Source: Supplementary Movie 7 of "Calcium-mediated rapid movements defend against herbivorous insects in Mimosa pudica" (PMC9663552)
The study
The authors made transgenic Mimosa pudica (sensitive plant) expressing the calcium sensor GCaMP6f, and image cytosolic calcium, electrical signals and leaf movement after touch, wounding or insect feeding, with and without drugs that interfere with calcium.

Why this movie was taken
It is one of the drug-treatment tests of calcium signals after wounding. A detached leaf was pretreated through its petiole with EGTA, a calcium chelator (50 mM, 3-5 h, then recovery), and filmed from the lower side by wide-field fluorescence. A leaflet is wounded with scissors at the white arrow labelled "wounding". Single panel; GCaMP6f brightness (higher when calcium rises) is shown in false colour, apparently black/purple for low and red to yellow for high; no colour key is visible. In this series the paper measures the wound site, leaflet vein, tertiary pulvinus (motor organ at the leaflet base) and rachilla (the axis bearing the leaflets); none is labelled here. Printed clock 0.0 to 30.0 s, 181 frames, about 0.17 s apart. No scale bar is visible.

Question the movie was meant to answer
In an EGTA-treated leaf, does the calcium signal change after wounding, and if so where and when, and do the leaflets move?

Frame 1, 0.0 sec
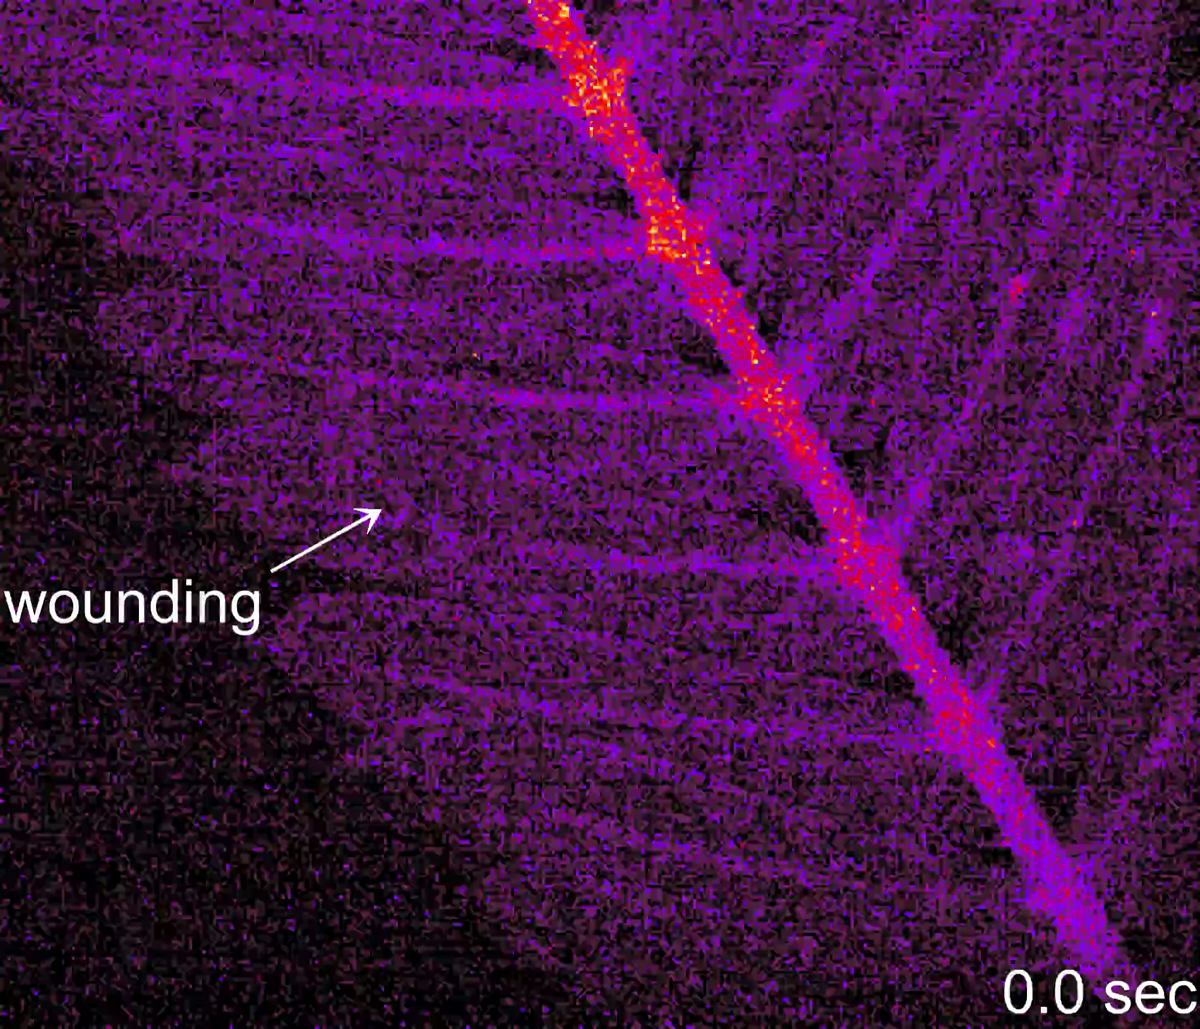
The leaf is at rest with its leaflets open, its tertiary pulvini presumably still turgid after the EGTA pretreatment and recovery. Paired leaflets spread from both sides of the rachilla. Each joins it through a small pulvinus, and its main vein runs out into the blade.

In untreated Mimosa, wounding triggers calcium and electrical signals that travel along veins into the rachilla and reach successive pulvini. There, calcium rises in the motor cells just before they lose ions and water. Turgor falls on one side of the pulvinus, and the leaflets fold upward in pairs. EGTA binds calcium in the cell-wall space and barely crosses membranes, so it should starve plasma-membrane channels of the calcium that enters during signalling. The cut will test whether the signal still starts, spreads and moves leaflets.

GCaMP6f is brightest in the rachilla, particularly around several leaflet insertions, fainter in the veins and low in the blades. This is a baseline, not evidence of a signal: thicker tissue, reporter abundance or autofluorescence could explain it as well as higher resting calcium, and uneven focus or illumination could contribute to the dimming along the rachilla. The marked leaflet shows no local calcium rise yet.

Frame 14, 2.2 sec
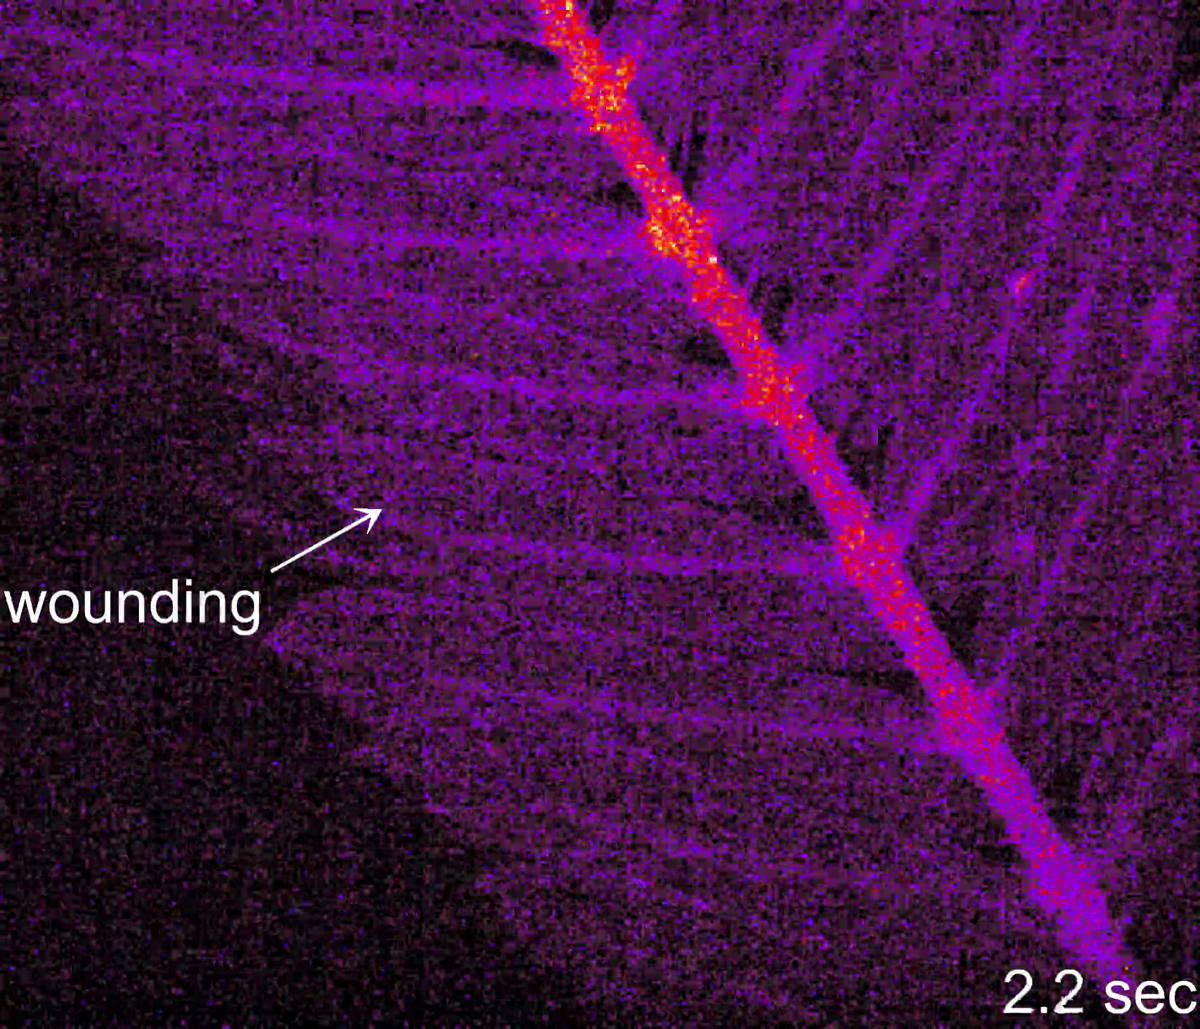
The leaf shows no calcium response yet and no leaflet folding. GCaMP6f around the arrow, along that leaflet's vein and at the leaflet insertions varies no more than frame-to-frame noise, and the rachilla keeps its resting pattern. The leaflets remain spread at the same angles to the rachilla, so the pulvinar motor cells show no sign of losing turgor on one side.

The outer ends of the leaflets beside and just above the arrow do become dimmer, as darkness advances inward over roughly the second second. Because several neighbouring tips fade together while their bases stay put, this is probably the scissors approaching and shading or nudging the tips, rather than calcium falling in their cells. The blades are not visible and no cut edge can be made out, so the tissue is probably still unwounded. This quiet period therefore says nothing yet about whether EGTA blocks the signal.

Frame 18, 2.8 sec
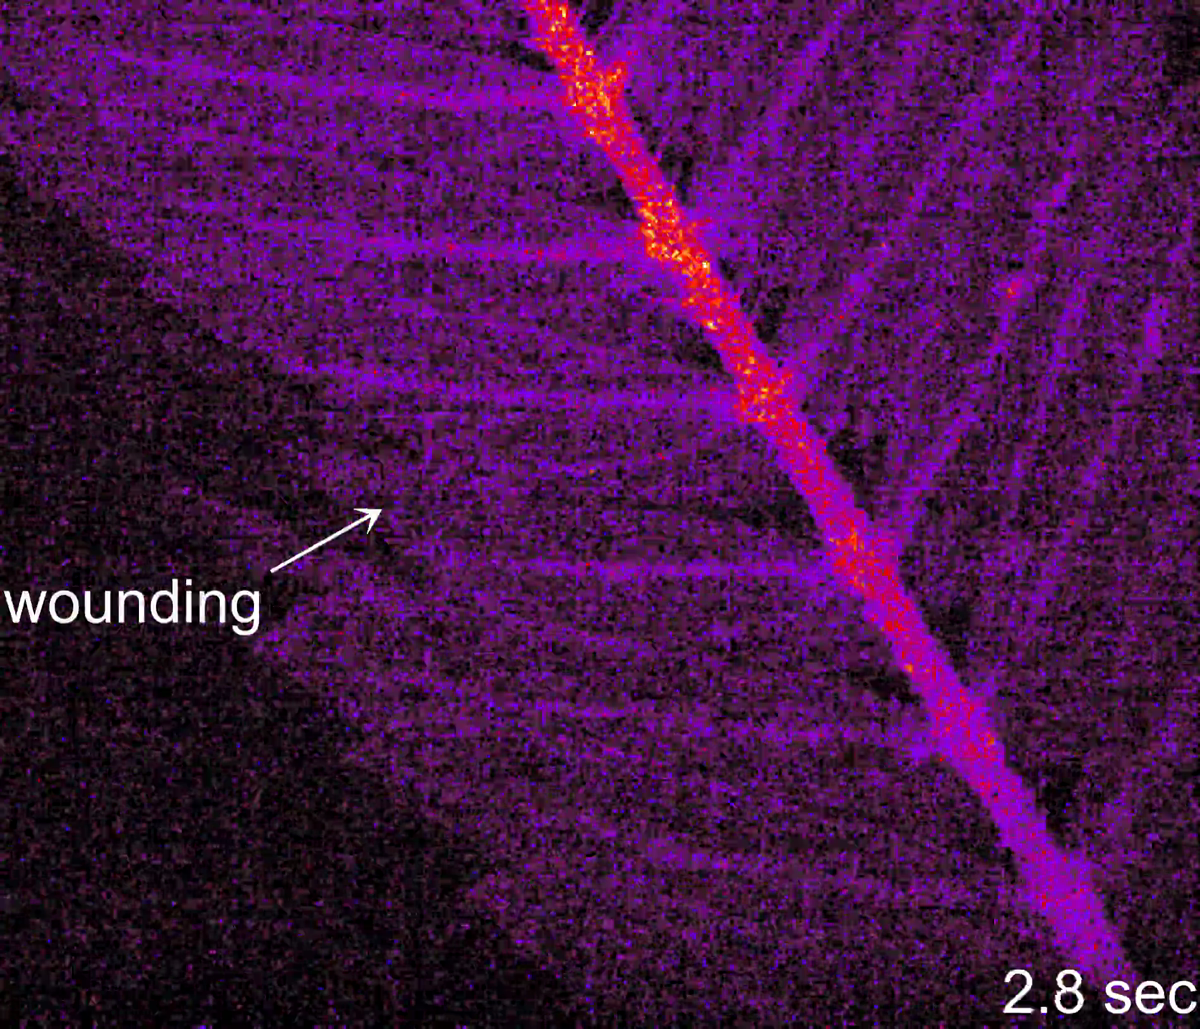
The leaf is probably now being handled by the scissors, but its cells show no calcium response. The rachilla shifts slightly toward the marked side, more at one end of the visible stretch than the other, and leaflets on both flanks move with it. It wavers before the larger displacement in the last frame. A tug or push on the leaf fits this better than pulvinar bending, which would change each leaflet's angle to the rachilla; those angles look essentially the same.

Shadow also deepens around the arrow and hides the outer part of that leaflet's vein, supporting the scissors explanation. No cut edge is visible, so contact is likely but wounding is unconfirmed. A few leaflet veins look crisper, but no GCaMP6f front spreads from the marked leaflet, and a small focus change with the movement could account for it. Touch alone can excite untreated Mimosa, but it is too early to credit EGTA with the silence.

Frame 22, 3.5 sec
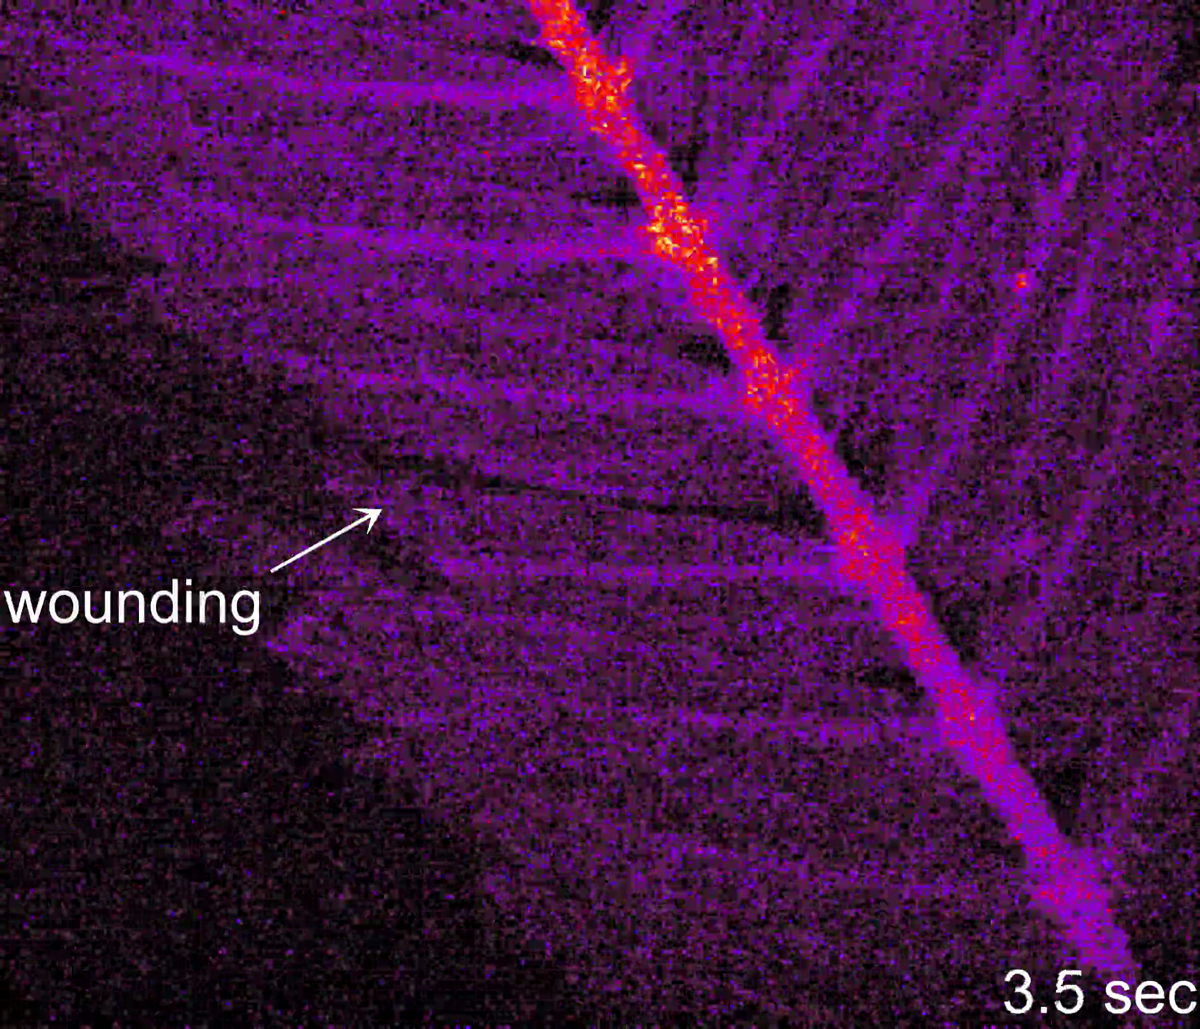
The leaf is still being moved by the scissors, with no calcium response visible in its cells. The rachilla drifts a little further toward the marked side, then in the last two frames swings back the other way, carrying leaflets on both flanks. A pull being released would do this, possibly as the blades close.

As the leaf swings back, a narrow dark gap opens between the marked leaflet and its neighbour, running almost to the rachilla. Their margins have probably been pried apart. Early pulvinar bending could also open a gap, but the other leaflets keep their angles and no pulvinus brightens first, so mechanical displacement fits better.

The marked leaflet's vein now stops abruptly beside the arrow, where a cut may have been made, but shadow could hide the rest. GCaMP6f in this vein and at its base stays within the flicker. If the cut has just happened, only a fraction of a second has passed, too little to call the signal blocked by EGTA.

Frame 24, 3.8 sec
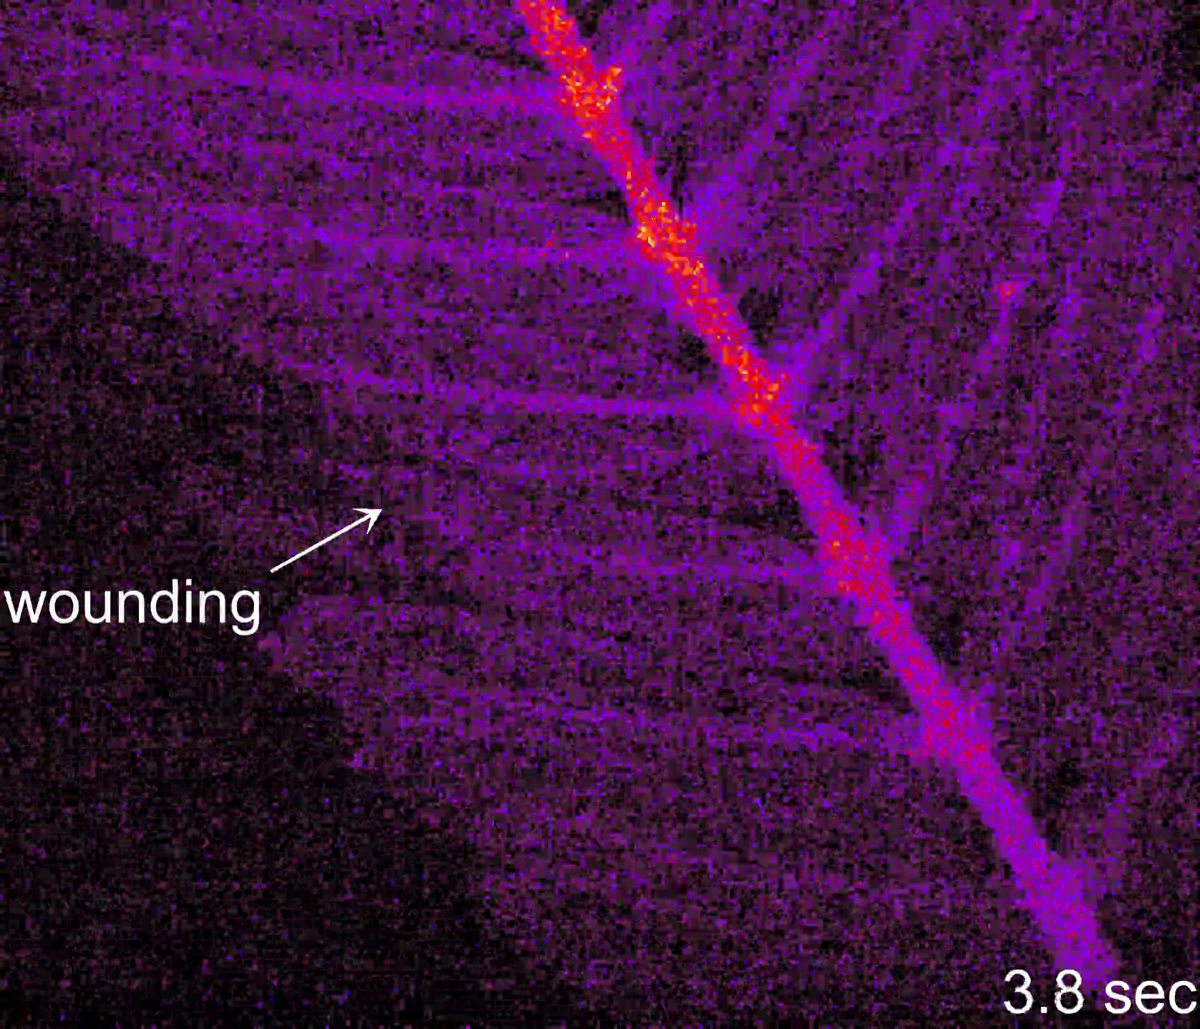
The leaf is still being moved by the scissors, and its cells show no calcium response yet. The rachilla holds its position at first, then between the last two frames jerks back toward the marked side and carries leaflets on both flanks with it.

In that same step the gap between the marked leaflet and its neighbour closes almost completely. This strengthens the view that the margins were pried apart: a Mimosa pulvinus that has lost turgor typically needs minutes to refill its motor cells, so it could not fold and reopen a leaflet within a fraction of a second. The other leaflets remain spread, so no pulvinus appears to have responded.

The marked leaflet's vein is now fainter and its abrupt end harder to trace, so the cut remains unconfirmed. Blurring or tilt during the jerk could explain the dimming as well as any change in calcium. GCaMP6f shows no rise in that vein, at its base or in the adjoining rachilla, but it is still too early to credit EGTA.

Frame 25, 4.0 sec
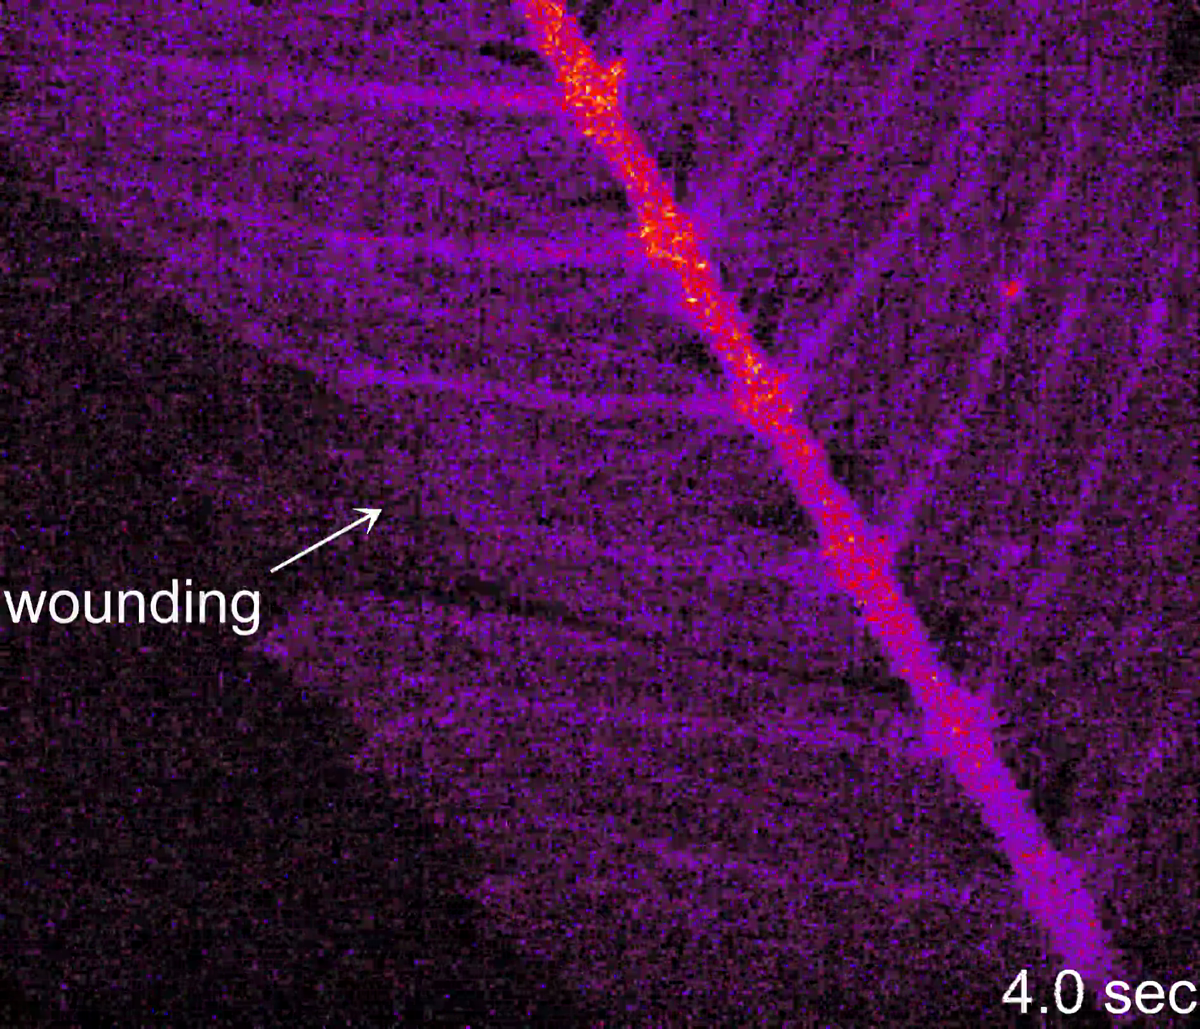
The leaf is still being moved mechanically, and its cells show no calcium response. A new gap has opened along the marked leaflet's other margin, the one away from the neighbour it had just been separated from, and runs nearly to the rachilla. The earlier gap stays closed, so the leaflet has swung sideways within the leaf plane in about 0.2 s. The scissors pushing first one side of the blade and then the other explains this; motor cells could not lose and regain turgor that fast. The rachilla shifts slightly with it, and the other leaflets stay spread.

Several veins look crisper and slightly brighter, including those of leaflets farther along the same flank and on the opposite one. A wound signal should begin in the marked leaflet, whose own vein remains faint, so less motion blur or a better focus is the likelier cause. The tissue around the arrow is still dim, with no clear cut edge and no local GCaMP6f rise. Wounding remains unconfirmed, so the silence cannot yet be credited to EGTA.

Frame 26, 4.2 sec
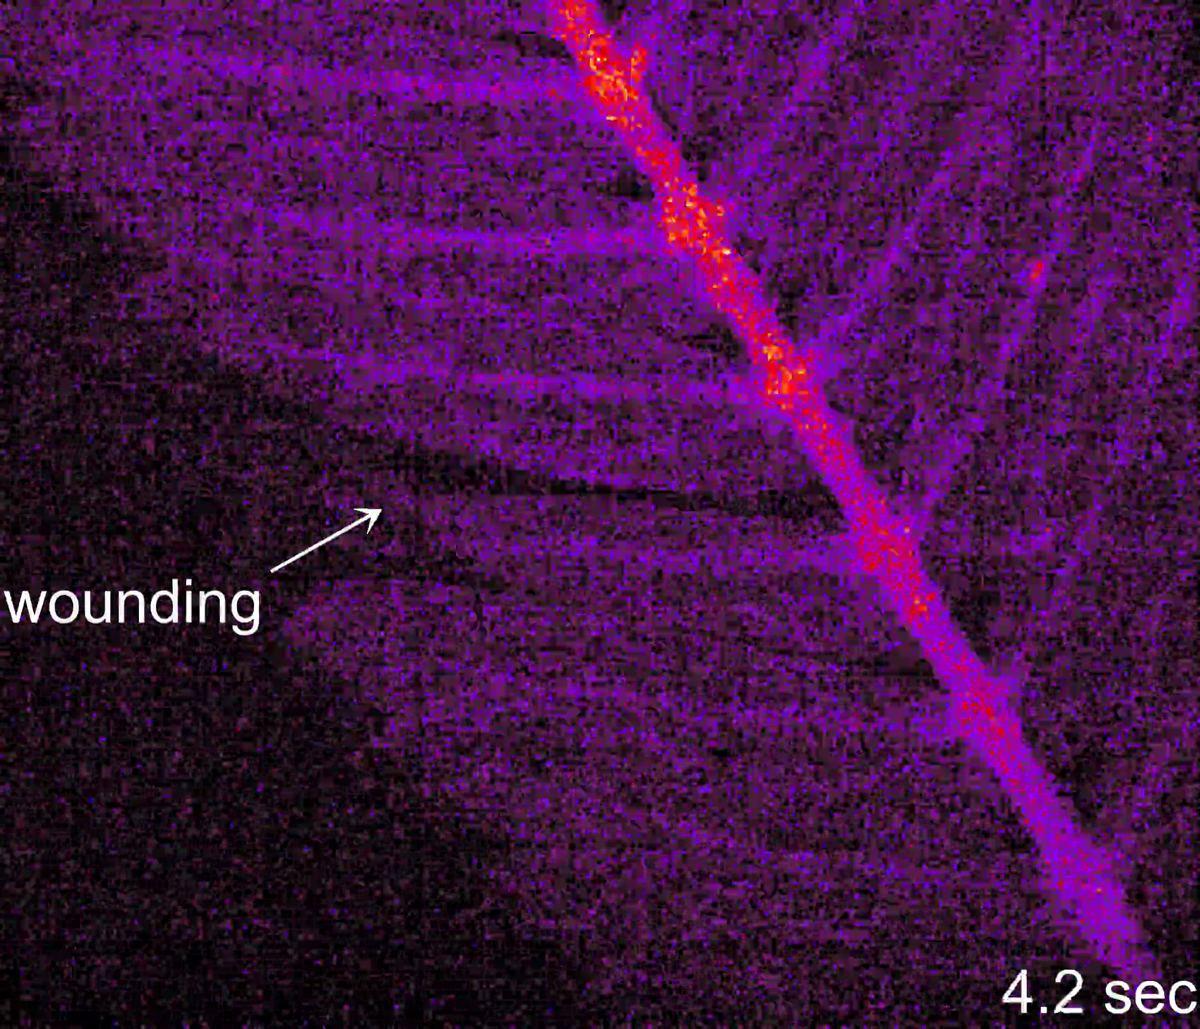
The marked leaflet has swung within the leaf plane, still without a visible calcium response. The gap along one margin has nearly closed while another opens along its opposite margin, almost to the rachilla. Its vein tilts toward the neighbour it had been separated from, while the adjacent leaflets keep nearly the same angles.

The rachilla simultaneously shifts away from the marked side, carrying leaflets on both flanks. A single pulvinus folding would not displace the whole axis, and this reversal took under 0.2 s, so the scissors are probably pushing or releasing the blade. The pulvinus would be bent passively, not driven by turgor loss in its motor cells.

GCaMP6f stays near baseline in the marked leaflet's vein, at its base and in the adjoining rachilla; the vein's slightly clearer course could reflect its new tilt. Shadow still obscures the blade's outer end, so a cut cannot be confirmed, and any effect of EGTA remains untested.

